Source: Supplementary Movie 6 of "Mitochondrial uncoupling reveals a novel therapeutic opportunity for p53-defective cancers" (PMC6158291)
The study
The authors compare how human cancer cells with and without the tumour suppressor p53 respond to niclosamide, an anti-tapeworm drug that carries protons across membranes, and use live imaging to follow calcium inside the cells.

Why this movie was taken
It belongs to a set comparing compounds in the two genotypes. By the supplement's list, these are HCT116 p53+/+ (wild-type) human colon cancer cells given a niclosamide analog in which a methyl group replaces the phenolic hydroxyl. The main text groups the movies slightly differently from that list, so the exact treatment is not fully certain. Cells were loaded for 30 min with Fluo-4 AM (green, brighter when cytosolic calcium rises). Single panel, widefield microscope, FITC filter, 37 °C, 5% CO2. The methods say the compound was added 1 min after imaging began and that events were recorded every 10 s; the file has about 301 distinct frames, so the true interval is unclear. Printed clock 00:00 to 10:00, apparently min:s. Scale bar 20 µm.

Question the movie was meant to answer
Does Fluo-4 fluorescence in these cells change over time after the compound is added, and if so, when and in which cells?

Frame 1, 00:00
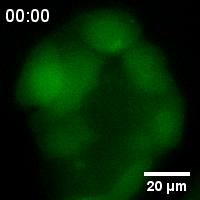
These HCT116 colon cancer cells grow as a tightly packed epithelial island, and this one holds several cells touching one another. Cells like these normally keep cytosolic calcium near 100 nM, thousands of times below the level outside, because pumps in the plasma membrane and endoplasmic reticulum (ER) constantly remove it and mitochondria can take it up using their membrane voltage. Niclosamide can collapse that voltage by shuttling protons, and its phenolic hydroxyl is the group that gives up and regains the proton. If the analog listed for this movie was used, that group is blocked, so it should uncouple poorly; the test is whether calcium still rises without proton carrying.

By the methods, the compound has not yet been added, so this is the baseline. The cells have taken up Fluo-4 and cut it to its trapped, calcium-sensitive form, giving a dim, diffuse signal. One cell at the island's edge is brightest, its neighbours are intermediate, and the interior is faint. Those differences probably reflect dye loading and cell thickness, with out-of-focus light blurring the borders, as much as resting calcium; a single frame cannot separate them. Each cell's later change from its own baseline will therefore be more informative than its brightness now.

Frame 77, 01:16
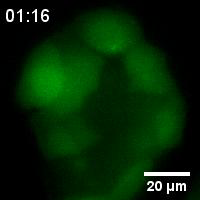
The cells hold cytosolic calcium steady for the first minute, then the whole island brightens briefly and slightly. Until about 01:04 Fluo-4 in each cell stays near its starting level, so entry and leak from the ER appear balanced by pumping. From 01:06 every region gains together, peaking at 01:10 to 01:12 about 5% (up to roughly 8% in some cells) above the level around it, and most of the gain is gone by 01:16. No wave is visible, and the ranking from bright to faint cells is unchanged, which fits stable differences in dye content and thickness.

If the clock and methods agree, the compound went in at 01:00, so this blip is probably tied to the addition. Adding liquid can stretch cells and make them release ATP, which in many epithelia triggers calcium release within seconds, and a weak shared response of that kind is possible. The faint interior gains nearly the same fraction, however, so a brief change in light or liquid explains most of it as well. Either way it is too small and short for large store release or sustained entry, but the compound may still be crossing membranes.

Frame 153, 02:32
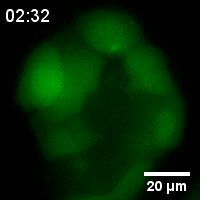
The island shows no calcium burst about 90 s after the scheduled addition, but the brightest edge cell begins a slow upward drift. The brief shared gain near 01:10 has ended by about 01:20. Fluo-4 in the bright cell's core then climbs gradually, to roughly a tenth above its first-minute level by 02:32, and the far-side edge cell gains a similar fraction. The neighbour touching the bright cell changes by only a few percent, the top cell stays about level, and the faint interior dims slightly. No cell spikes.

If the drift is calcium, entry or ER leak is running slightly ahead of pumping in two cells. The bright cell's border sharpens as the interior dims, however, so a slow focus shift or a change in cell shape could concentrate the signal and produce much of the same drift.

Protonophores generally depolarise mitochondria within seconds to a minute or two, so the lack of a large shared rise fits an analog that cannot carry protons well. It does not prove this, because mitochondrial voltage is not measured here and uncoupling need not raise cytosolic calcium at once. Dye bleaching could also hide part of a slow rise, and a delayed response remains possible.

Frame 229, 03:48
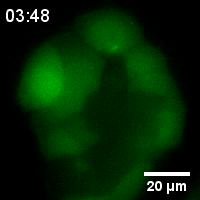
The brightest edge cell probably undergoes a small, slow rise in cytosolic calcium, while most of the island keeps its balance. Fluo-4 in that cell holds until about 03:00, climbs by some 15 to 20% to 03:24, stays high to about 03:36 and has slipped back by 03:46, still a little above where it began. Its outline barely changes and its touching neighbour and the top cell do not brighten with it, which argues against a lamp change, though a focus shift or local thickening of the cell could contribute. The cell below the bright pair flickers weakly for a few seconds near 03:22 and has gained again slightly by 03:48.

A climb over about 24 s followed by partial decline would fit brief ER release or entry that the pumps are now offsetting. The touching neighbour stays flat, so no detectable signal passes through gap junctions or released ATP. Coming two minutes after the scheduled addition and mainly in one cell, this could be spontaneous activity; it is not the shared response expected if the compound strongly disturbed calcium in every cell.

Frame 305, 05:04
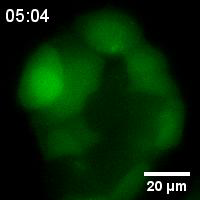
The cell below the bright pair becomes active for the first time, while the brightest edge cell keeps drifting upward. Fluo-4 in the lower cell rises from about 04:10, stays roughly 15 to 20% up with small peaks, and is back at its earlier level by about 05:00. The gain sits in one compact patch, probably the thick region around its nucleus, and the cell's outline holds, so a local calcium rise fits, though thickening could look similar. ER release or entry probably outran pumping for about 45 s and then eased.

The bright cell gains about a tenth by 05:04, unevenly and without a spike, so its dip at 03:48 now looks like fluctuation on a slow upward drift. The far-side edge cell gains a similar fraction, and the touching neighbour gains a few percent. The bright cell's edge is also crisper, however, so a focus shift or rounding could produce part of these slow gains.

About four minutes after the scheduled addition, the island still shows no large shared calcium rise. That fits a weakly active analog, but neither mitochondrial voltage nor compound uptake is measured here.

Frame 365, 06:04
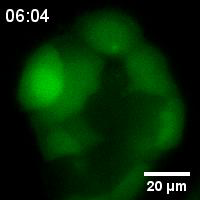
The brightest edge cell now raises cytosolic calcium more convincingly, and the far-side edge cell and the touching neighbour gain alongside it. Fluo-4 in the bright cell first sags until about 05:42, steps up from 05:44 to 05:54, slips back by 06:02 and climbs again at 06:04, about a tenth above its 05:04 level. The far-side cell gains some 15% over the minute, mostly by 05:30 and again near 05:46. The touching neighbour gains more gradually, from about 05:30; it rises while the bright cell is still low, so blurred light from that cell cannot explain all of it. The patch in the cell below dims to about 05:20, partly recovers, then brightens abruptly at 06:04, though local thickening or a focus change could also do this.

The top cell stays flat or dims slightly, so a stronger lamp is an unlikely cause. Calcium leak or entry has probably begun to outrun pumping in several cells, but the gains start at different times and no travelling wave is visible. About five minutes after the scheduled addition, this could be a slow, uneven response to the compound or spontaneous activity.

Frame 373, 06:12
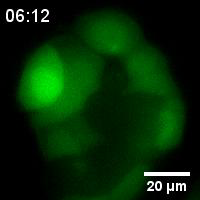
The brightest edge cell keeps accumulating cytosolic calcium, and the sustained response now looks largely confined to it. Its Fluo-4 signal climbs at both 06:08 and 06:12, extending the rise that began around 05:44. The gain is strongest in the rounded core, probably the thick region around the nucleus, where more dye lies in the light path and calcium can also enter through nuclear pores. The cell's outline barely changes, so calcium explains this better than rounding, though some thickening could still add to it.

A climb lasting about half a minute, with its steepest part over these last 10 s, suggests that entry or ER leak is outrunning the pumps; Fluo-4 cannot identify the source. The touching neighbour stays roughly level apart from a small gain in its lower part at 06:12, giving no clear sign of calcium spreading between them. The patch in the cell below stays bright only until about 06:08 and is gone by 06:12, so that cell produced a flicker of some 6 to 8 s, like a local calcium event quickly cleared, rather than the start of a sustained response.

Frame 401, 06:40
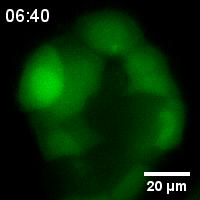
The brightest edge cell reaches a calcium peak and begins to clear it, and the edge cell on the opposite upper side fires a smaller transient as it does so. Fluo-4 in the bright cell reaches its maximum near 06:30, falls quickly from 06:34 and by 06:40 is below its 06:12 level. The climb of about 45 s followed by a loss within some 10 s suggests that entry or ER leak eased, letting the plasma membrane and ER pumps overtake it. The cell keeps its outline, so this looks more like a calcium transient than a change in thickness.

The opposite cell gains slowly at first, then more steeply from about 06:30, peaks near 06:38 about a fifth above its 06:12 level and is starting to fall by 06:40. The patch in the cell below the bright pair brightens again from 06:32. Opposite changes argue against lamp drift, and since the touching neighbour and the top cell stay nearly level, no wave is seen crossing the cells between. The close timing could be chance, or a diffusing signal such as ATP acting on the more responsive cells. The far-side edge cell also makes a brief, small rise at 06:16 to 06:20.

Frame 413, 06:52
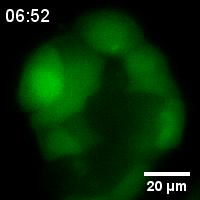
The touching neighbour now begins a faster local rise in cytosolic calcium as the brightest edge cell recovers. Fluo-4 in the neighbour stays nearly level until about 06:46, then climbs through 06:52, with the clearest gain in its lower part, where a lobe running beneath the bright cell to the island's margin becomes visible. The neighbour's inner border stays put, and a crawling cell would hardly fill that lobe within about 6 s, so calcium rising in an existing thin region is more likely. A bleb or a focus shift could contribute, but scattered light from the bright cell cannot explain it, because that cell has dropped sharply to 06:44 and then stays nearly level or dims slightly.

Calcium entry or ER release has probably begun to outpace pumping in this lower region. The rise starts about 15 s after the bright cell peaked, so a delayed signal through gap junctions or released ATP is possible, as is a separate response to the compound. The opposite upper cell finishes its transient by about 06:48, and the patch in the cell below peaks near 06:45 and stays bright. Several cells are therefore active within half a minute, but at different moments rather than in one shared rise.

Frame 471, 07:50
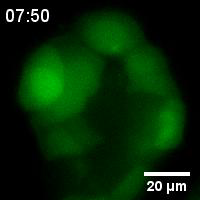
The touching neighbour repeats its local calcium rise and then clears it more slowly, while the brightest edge cell keeps fluctuating around a raised level. Fluo-4 in the neighbour's lower lobe falls by 06:56, rises to a second peak at 07:02 and drops again within about 4 s, but part of the gain lingers until about 07:20 before fading. The upper part of that cell gains only a few percent at 07:02. If this is calcium, two brief local releases or entries about 10 s apart stayed mostly in the lower region, and pumps took some 20 s to remove the remainder. A bleb retracting or a small focus shift would look similar. A further short blip comes at 07:46.

The bright cell dips at 07:00, rebounds to a peak at 07:12, falls back by 07:16 to 07:18 and then stays nearly level, so its clearance has stalled. The cell below loses its patch gradually, with another flicker at 07:22. The far-side edge cell begins to edge upward from about 07:44. These brief changes, at different moments, suggest local fluctuations more than a signal spreading from the bright cell. Almost seven minutes after the scheduled addition, the island still shows no shared, sustained rise.

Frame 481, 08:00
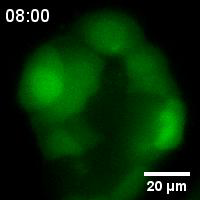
The edge cell on the far side of the island, about 50 µm from the brightest one, now starts a cytosolic calcium rise of its own. Its Fluo-4 signal is level to about 07:52, edges up by 07:56, is clearly higher at 07:58 and takes its largest step by 08:00. The outline stays put while the signal gains across the cell and along its inner flank, most strongly in the lower part, so calcium explains this better than thickening or a focus shift.

The accelerating start would fit ER release, in which calcium promotes opening of more IP3 receptors, but channel entry could look similar. The brightest cell stays nearly level and the cell beside the responder on the upper edge does not rise, so no wave is visible and a lamp change is unlikely. The small gain in the cell below the bright pair is within its earlier fluctuations. Seven minutes after the scheduled addition, this could be another unsynchronised response to the compound or spontaneous activity.

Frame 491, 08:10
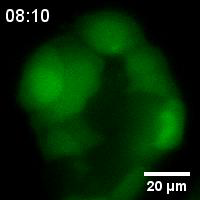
The far-side edge cell completes a short cytosolic calcium transient and begins to recover. Its Fluo-4 signal stays near its peak from 08:00 to 08:04, is clearly lower by 08:08 and falls again by 08:10, most strongly in the lower part that had gained most. Release or entry has probably shut off, leaving the plasma membrane and ER pumps to clear the excess. The rise, peak and initial fall fit within about 20 s, faster than the brightest cell's earlier climb; this fits a brief ER release, but Fluo-4 cannot exclude channel entry.

The brightest cell's core also dims by 08:08 to 08:10, while its touching neighbour gains slightly and the patch in the cell below fades. Details there look softer at 08:10, so a focus shift may exaggerate part of these losses, including the far cell's. No adjoining cell shows a clear delayed transient, so the response again appears local rather than an island-wide calcium overload.

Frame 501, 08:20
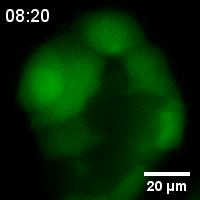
The far-side edge cell keeps clearing its calcium transient, now more gradually than it rose. Its Fluo-4 signal falls in small steps from 08:10 through 08:20, most clearly along the inner flank and lower part, while its outline stays put. A rise within about 8 s followed by a decline over at least 16 s fits release or entry that shut off quickly, leaving ER and plasma membrane pumps to remove the load. Fluo-4 binds calcium itself, so it may prolong this tail, and mitochondria could help only if they keep their voltage, which is not measured here.

The brightest cell and the top cell stay nearly level as the far cell dims, which weakens my concern that focus loss explained much of its decline. The cell below the bright pair loses its patch by about 08:16 and stays even, probably another local fluctuation. The cells touching the far cell show no delayed rise, so I still see no sign of spread.

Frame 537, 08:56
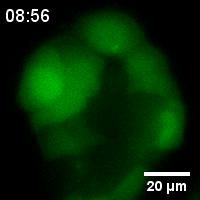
The far-side edge cell fires a second cytosolic calcium transient, and two other cells brighten close to the same time. Fluo-4 in the far cell finishes its earlier decline near 08:26, creeps up, then climbs from 08:40 to a peak at 08:46, almost 30% above that low, and has lost about two thirds of the gain by 08:56. This comes about 43 s after its first peak. The cell below the bright pair brightens from about 08:30, peaks at 08:40 and fades by 08:54, and an elongated cell at the margin next to the far one gains about a tenth from 08:38 to 08:54. The overlap could mean a shared trigger such as ATP, or chance, since the lower cell leads by several seconds and most of the island does not join in.

The brightest cell dips slightly near 08:32 and rises between 08:50 and 08:56. Its touching neighbour gains signal over the same few seconds, and the lower lobe seen at 06:52 reappears with a sharper border. Return of the same lobe fits a site of repeated local ER release or entry, perhaps shared through gap junctions, but scattered light, a focus shift or a bleb remains possible. The top cell is no brighter than at 08:20, arguing against a stronger lamp. Almost eight minutes after the scheduled addition, pumps still limit these events.

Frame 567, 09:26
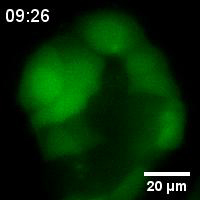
The touching neighbour raises cytosolic calcium twice more, in the same lower part that responded at 06:52. Fluo-4 there completes a transient that began at about 08:50, peaking at 08:58 to 09:00 and falling by 09:06, with the upper part of the cell sharing a smaller gain. It then recovers in steps from about 09:12 and peaks higher at 09:24 to 09:26, spreading into the lobe that reaches the island's margin. The two peaks lie about 26 s apart. ER release or entry is probably concentrated in the lower region, with pumps limiting its spread.

The brightest cell's core is slightly dimmer by 09:26, so scattered light cannot explain the neighbour's gain; this weakens that option from 08:56. The bright cell's own rise there lasted only to about 09:06. The neighbour's outline barely moves, though local thickening or a small focus shift could still contribute.

The cell below regains a faint patch, within its earlier fluctuations, while the far-side cell declines further to about 09:08 and the top cell shows no clear rise. More than eight minutes after the scheduled addition, calcium activity still looks local and recurrent, whether caused by the compound or spontaneous.

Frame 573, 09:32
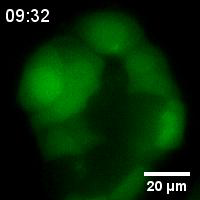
The touching neighbour clears its latest local calcium rise almost as soon as it peaks. Its Fluo-4 signal falls stepwise from 09:26 to 09:32, most strongly in the lower part and in the lobe reaching the island's margin, and more weakly in the upper part. The rise took roughly 14 s, but much of the gain is gone within about 6 s, so ER release or entry has probably stopped while nearby pumps remove the load and calcium diffuses away and binds buffers. The same lobe also faded quickly after 07:02, which supports a recurrent local site. The cell's lower border softens as it dims, so a focus change or a retracting bleb could still contribute.

The brightest cell's core stays nearly level, and the far-side cell gains modestly by 09:32, so neither bleaching nor a weaker lamp explains the neighbour's fall. The far cell's gain is still within its earlier fluctuations. More than eight minutes after the scheduled addition, the neighbour can still limit and reverse its calcium load.

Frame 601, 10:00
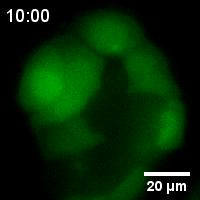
The far-side edge cell fires a third cytosolic calcium transient and clears it, showing that it repeats such events. Its Fluo-4 signal climbs from about 09:28, reaches a plateau at 09:34 to 09:40 in the same inner and lower region as before, stays fairly high to 09:48, then falls steeply to 09:56. The gain at 09:32, which I called ordinary fluctuation, now looks like the start of this event.

The peaks near 08:03, 08:46 and 09:37 lie about 43 and 51 s apart, which fits ER stores releasing, refilling through SERCA pumps and releasing again, though repeated channel entry is possible. The elongated margin cell beside it gains at 09:32 to 09:42, and the cell below the bright pair flickers up at 09:36, as both did near the second peak, so a shared trigger is possible; the lower cell then dims to its lowest level. The top cell brightens for about 6 s at 09:48, and the neighbour's lower part starts to gain again at the end. The brightest cell changes little, so a lamp change is unlikely.

Nine minutes after the scheduled addition, the island shows local, reversible activity rather than a shared sustained rise. That fits a weakly uncoupling analog, but from this movie alone spontaneous activity cannot be separated from a drug effect.

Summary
These HCT116 cells hold cytosolic calcium low by balancing entry and ER leak against pumps in the plasma membrane and ER. A brief, nearly uniform gain of about 5% at 01:06–01:16 follows the scheduled addition; it probably reflects the handling more than the compound. The brightest edge cell then drifts up from about 01:30, climbs from 05:44, peaks near 06:30 at almost twice its starting signal and falls sharply by 06:44. The cell opposite it on the upper edge makes one smaller transient, peaking at 06:38. The touching neighbour pulses in its lower part at 06:52, 07:02, 09:00 and 09:26. The far-side edge cell fires three transients, peaking near 08:03, 08:46 and 09:37. These events reverse without a visible wave, so release or entry probably stops and pumps catch up.

Recovery is not complete. At 10:00 the neighbour's lower part and the far-side cell are still about 50% brighter than in the first 30 s or so, and the bright cell's core about 20%. Calcium may have settled higher in some cells, but borders also sharpened by 05:04 while the interior lost about a fifth of its signal, so focus and bleaching contribute an unknown share.

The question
The movie answers this partly. Fluo-4 does change after the scheduled addition: most clearly in the brightest edge cell (05:44–06:44), the upper-edge cell (06:30–06:48), the neighbour (06:46–07:24, 08:50–09:32) and the far-side cell (07:56–08:20, 08:40–08:56, 09:28–09:56). The cell below the bright pair flickers repeatedly, first for about 45 s from 04:10, the top cell changes little, and the faint interior shows no clear rise. Nothing resembles a large, synchronised burst.

The companion movies of the same genotype give that absence meaning. With niclosamide, the cells rise together to about 2 to 8 times their baseline near 02:35, and with FCCP to about 1.4 to 2.3 times, mostly near 01:45. With solvent alone, cells also brighten near 01:15–01:25 and later fluctuate separately, up to about 1.8 times. The analog's activity is therefore within the range seen in solvent. This agrees with other work in which a methoxy group in place of the phenolic hydroxyl abolished uncoupling (PMC11216929). One movie per condition, uncertain treatment labels and unmeasured mitochondrial voltage still leave a small drug effect possible, and this movie alone cannot test p53 dependence.

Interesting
First, the far-side cell repeats transients about 43 and 51 s apart in the same region. This could be ER release and SERCA refilling; three events only hint at a rhythm. My confidence is good for repetition and low for mechanism. Longer recordings in calcium-free medium, with IP3 receptor or SERCA inhibition, would test it.

Second, the last two far-side transients overlap with gains in the cell below the bright pair and in an elongated margin cell, and the upper-edge transient peaks 8 s after the bright cell. A diffusing signal such as ATP might link some cells, or busy cells might overlap by chance. My confidence in coupling is low. Apyrase to remove ATP, gap-junction blockers and confocal imaging with a membrane marker would separate these possibilities.

Third, the clear events occur in cells at the island's margin. Margin cells might be more excitable or more exposed to compound, but the faint interior may simply hold too little dye to reveal activity, or be partly thin or empty. My confidence is low. A ratiometric calcium sensor and nuclear stain across many islands would show whether position matters.

